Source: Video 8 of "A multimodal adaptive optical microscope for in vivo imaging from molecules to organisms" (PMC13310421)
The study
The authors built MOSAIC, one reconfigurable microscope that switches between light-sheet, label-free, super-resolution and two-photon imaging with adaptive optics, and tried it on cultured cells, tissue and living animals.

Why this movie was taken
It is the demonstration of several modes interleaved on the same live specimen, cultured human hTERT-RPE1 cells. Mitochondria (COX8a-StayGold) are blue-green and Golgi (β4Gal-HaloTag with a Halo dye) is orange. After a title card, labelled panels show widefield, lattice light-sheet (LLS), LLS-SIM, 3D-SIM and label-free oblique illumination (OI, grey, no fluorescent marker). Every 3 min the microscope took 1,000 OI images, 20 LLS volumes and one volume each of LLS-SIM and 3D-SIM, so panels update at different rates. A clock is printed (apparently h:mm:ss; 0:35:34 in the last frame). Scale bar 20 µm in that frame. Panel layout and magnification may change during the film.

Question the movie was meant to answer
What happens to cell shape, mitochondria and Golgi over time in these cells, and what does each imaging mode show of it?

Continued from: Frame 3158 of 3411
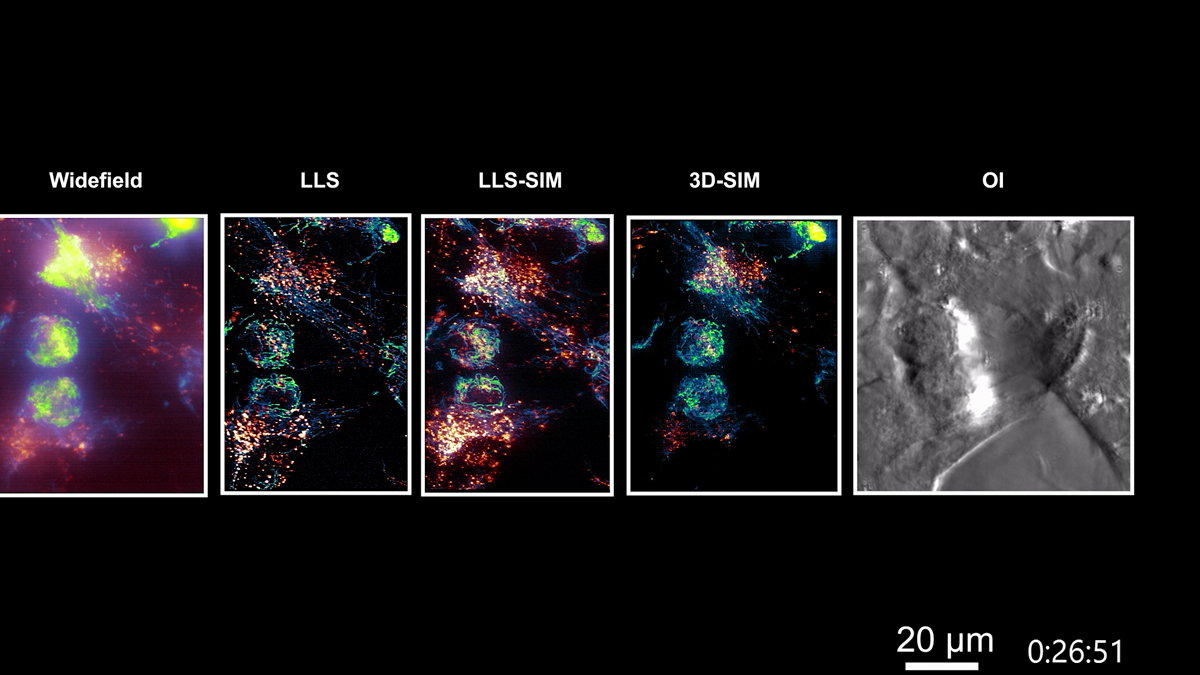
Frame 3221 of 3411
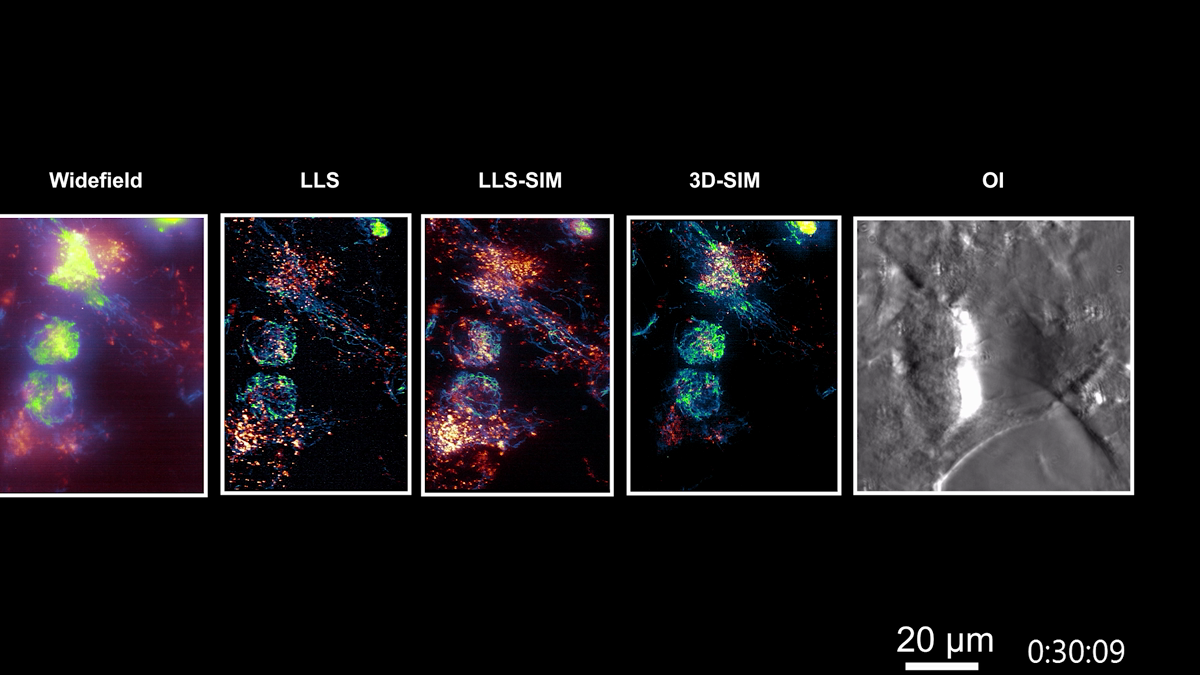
The daughters stay in the slow post-cleavage phase: about 12 minutes after the mitochondrial gap appeared they are still round and abutting, with no visible respreading or bridge loss. Both keep long mitochondrial tubules. By 0:30:09 3D-SIM shows mitochondria denser on one flank of the upper daughter and on the opposite flank of the lower one, and LLS still shows the lower daughter's ring, as expected around a nucleus. The upper daughter's β4Gal-T1 puncta stay clustered among its dense mitochondria, while the lower daughter's are few and scattered. A Golgi may be reassembling in the upper cell, but no continuous ribbon is resolved.

In OI the two bright flanks join by 0:27:26 into a continuous band that is narrower by 0:30:09. Cortical relaxation or tilting could align their sloping surfaces; it is not refusion, because the mitochondrial baskets stay separate.

The smooth area's border bows outward by a few micrometres, which suits a mobile lamella advancing or neighbouring cell edges retreating.

LLS-SIM dims and blurs across all cells in one update, so this is probably altered sampling rather than organelle loss.

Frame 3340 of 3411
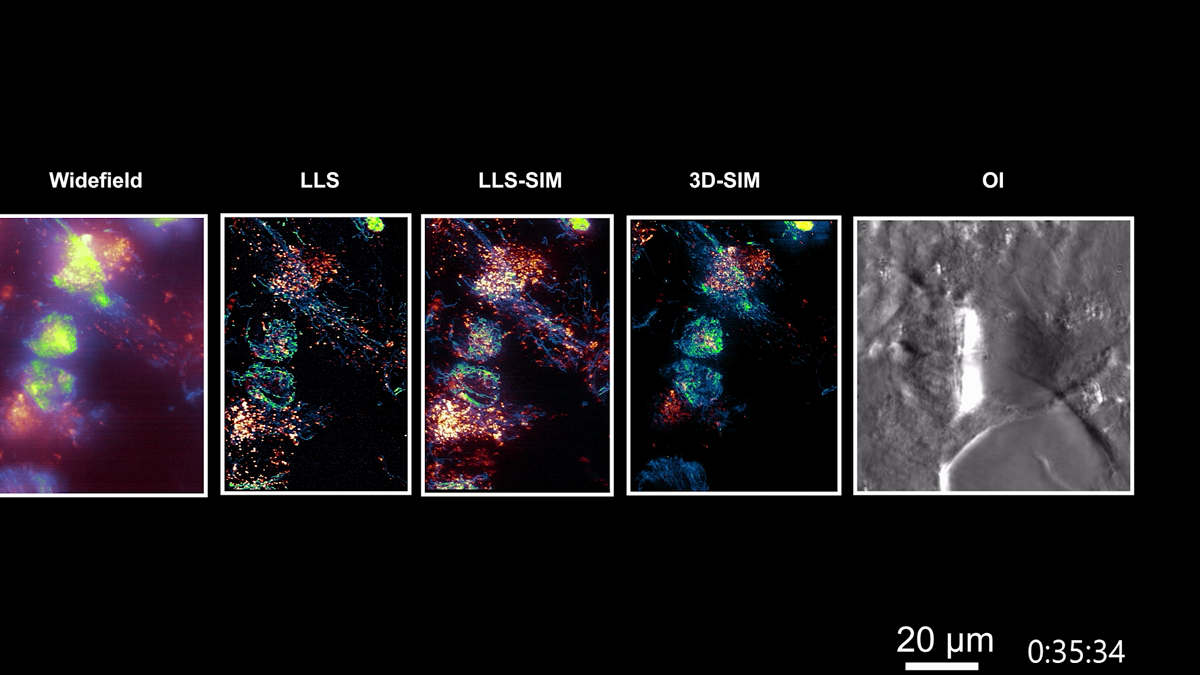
The daughters remain in the slow post-cleavage phase about 17 minutes after the mitochondrial gap appeared: still round and abutting, with neither respreading nor bridge loss visible. The main internal change comes with the SIM update shown by 0:33:00. The lower daughter's LLS-SIM ring gains thick, parallel tubules curving across it, while the upper daughter stays densely filled. Tubules may be realigning on rebuilding interphase microtubules, or a slight tilt may have exposed them. In 3D-SIM the upper daughter's β4Gal-T1 puncta remain one compact cluster, while the lower daughter has small patches and scattered puncta; neither shows a continuous ribbon.

A further cell's dome of fine mitochondrial tubules also appears at the field's lower edge, clearest in 3D-SIM, and the lower daughter and lower neighbour shift a few micrometres toward the upper daughter. Debris in OI stays in place, so cell movement or contraction is likelier than field drift. Horizontal streaks at that edge in LLS-SIM suggest movement during the scan.

In OI the daughters' shared flank straightens and the smooth area's nearby margin steepens, perhaps as the arriving cell pulls or pushes on it. LLS-SIM signal recovers in most cells, supporting altered sampling as the cause of the earlier dimming.

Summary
RPE1 cells remodel their cortex, mitochondria and Golgi-derived membranes together as one of them divides. A compact, rounded cell about 25 µm across began with long COX8a-labelled mitochondria basketed around a clear zone, probably a spindle region. Mitochondria covered much of this zone by about 0:06:00. The basket was oval at 0:09:00 and bilobed at 0:11:51, as expected of anaphase elongation and furrowing, which RhoA-driven actomyosin normally powers. At 0:15:00 the two baskets met only at a point, and by 0:18:00 a mitochondria-free gap separated two daughters. Both inherited tubular mitochondria, which came to surround clear areas, probably re-forming nuclei. In 3D-SIM β4Gal-T1 puncta clustered in the upper daughter, while the lower showed fewer. At 0:35:34 the daughters were still round and abutting, with no visible respreading or abscission. Meanwhile the neighbours moved apart: the upper one drew its organelles together and travelled more than 10 µm, the lower shifted the other way and its border retracted. The earlier wedge display covers the same recording, with each daughter falling in different wedges.

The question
The movie answers this partly. It clearly shows a round cell becoming two, with mitochondria shared as tubules and Golgi marker as puncta (frames 2780–3039), followed by slow reorganisation (3158–3340). OI shows the rim, cleft and retracting neighbour border that fluorescence misses, but not organelle identity. Widefield shows the bilobed outline but blurs depth. LLS follows rings and puncta in short bursts; LLS-SIM resolves tubules best, and 3D-SIM confirms the two baskets. All modes jump together about every three minutes, so cleavage was caught in only two or three time points. Still-volume views (575–1149) establish that the network is tubular. Depth changes and missing chromatin and membrane markers leave mitotic stage, fission rates and Golgi identity unresolved.

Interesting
Mitochondria stayed largely tubular through division, although they are described as fully fragmented in metaphase and anaphase (PMC8595210). Fission may be weak here, or the reporter may favour elongation. I am fairly confident of the tubules, less of the cause. Compare unlabelled and Drp1-inhibited cells, with a chromatin marker and fast LLS.

The upper daughter's β4Gal-T1 cluster tightened from 0:15:00 to 0:27:09 and held two to four times the lower one's 3D-SIM signal, although mitochondria were shared about evenly. This could be early Golgi reassembly with uneven inheritance, or the lower cell's different depth. The puncta were also dispersed in spread neighbours, so some may be endosomes or lysosomes. The cluster is convincing; its identity and the inequality are uncertain. Co-stain GM130, TGN46 and LAMP1, and compare endogenous tagging.

The neighbours moved in opposite directions while debris in OI stayed fixed, and the lower one's border jumped back at 0:12:09, together with anaphase elongation. Crawling, tension from the dividing cell or light stress could drive this. The movement is fairly certain, these causes speculative. Track a membrane marker in sparse and crowded fields, vary light dose, and inhibit myosin II.

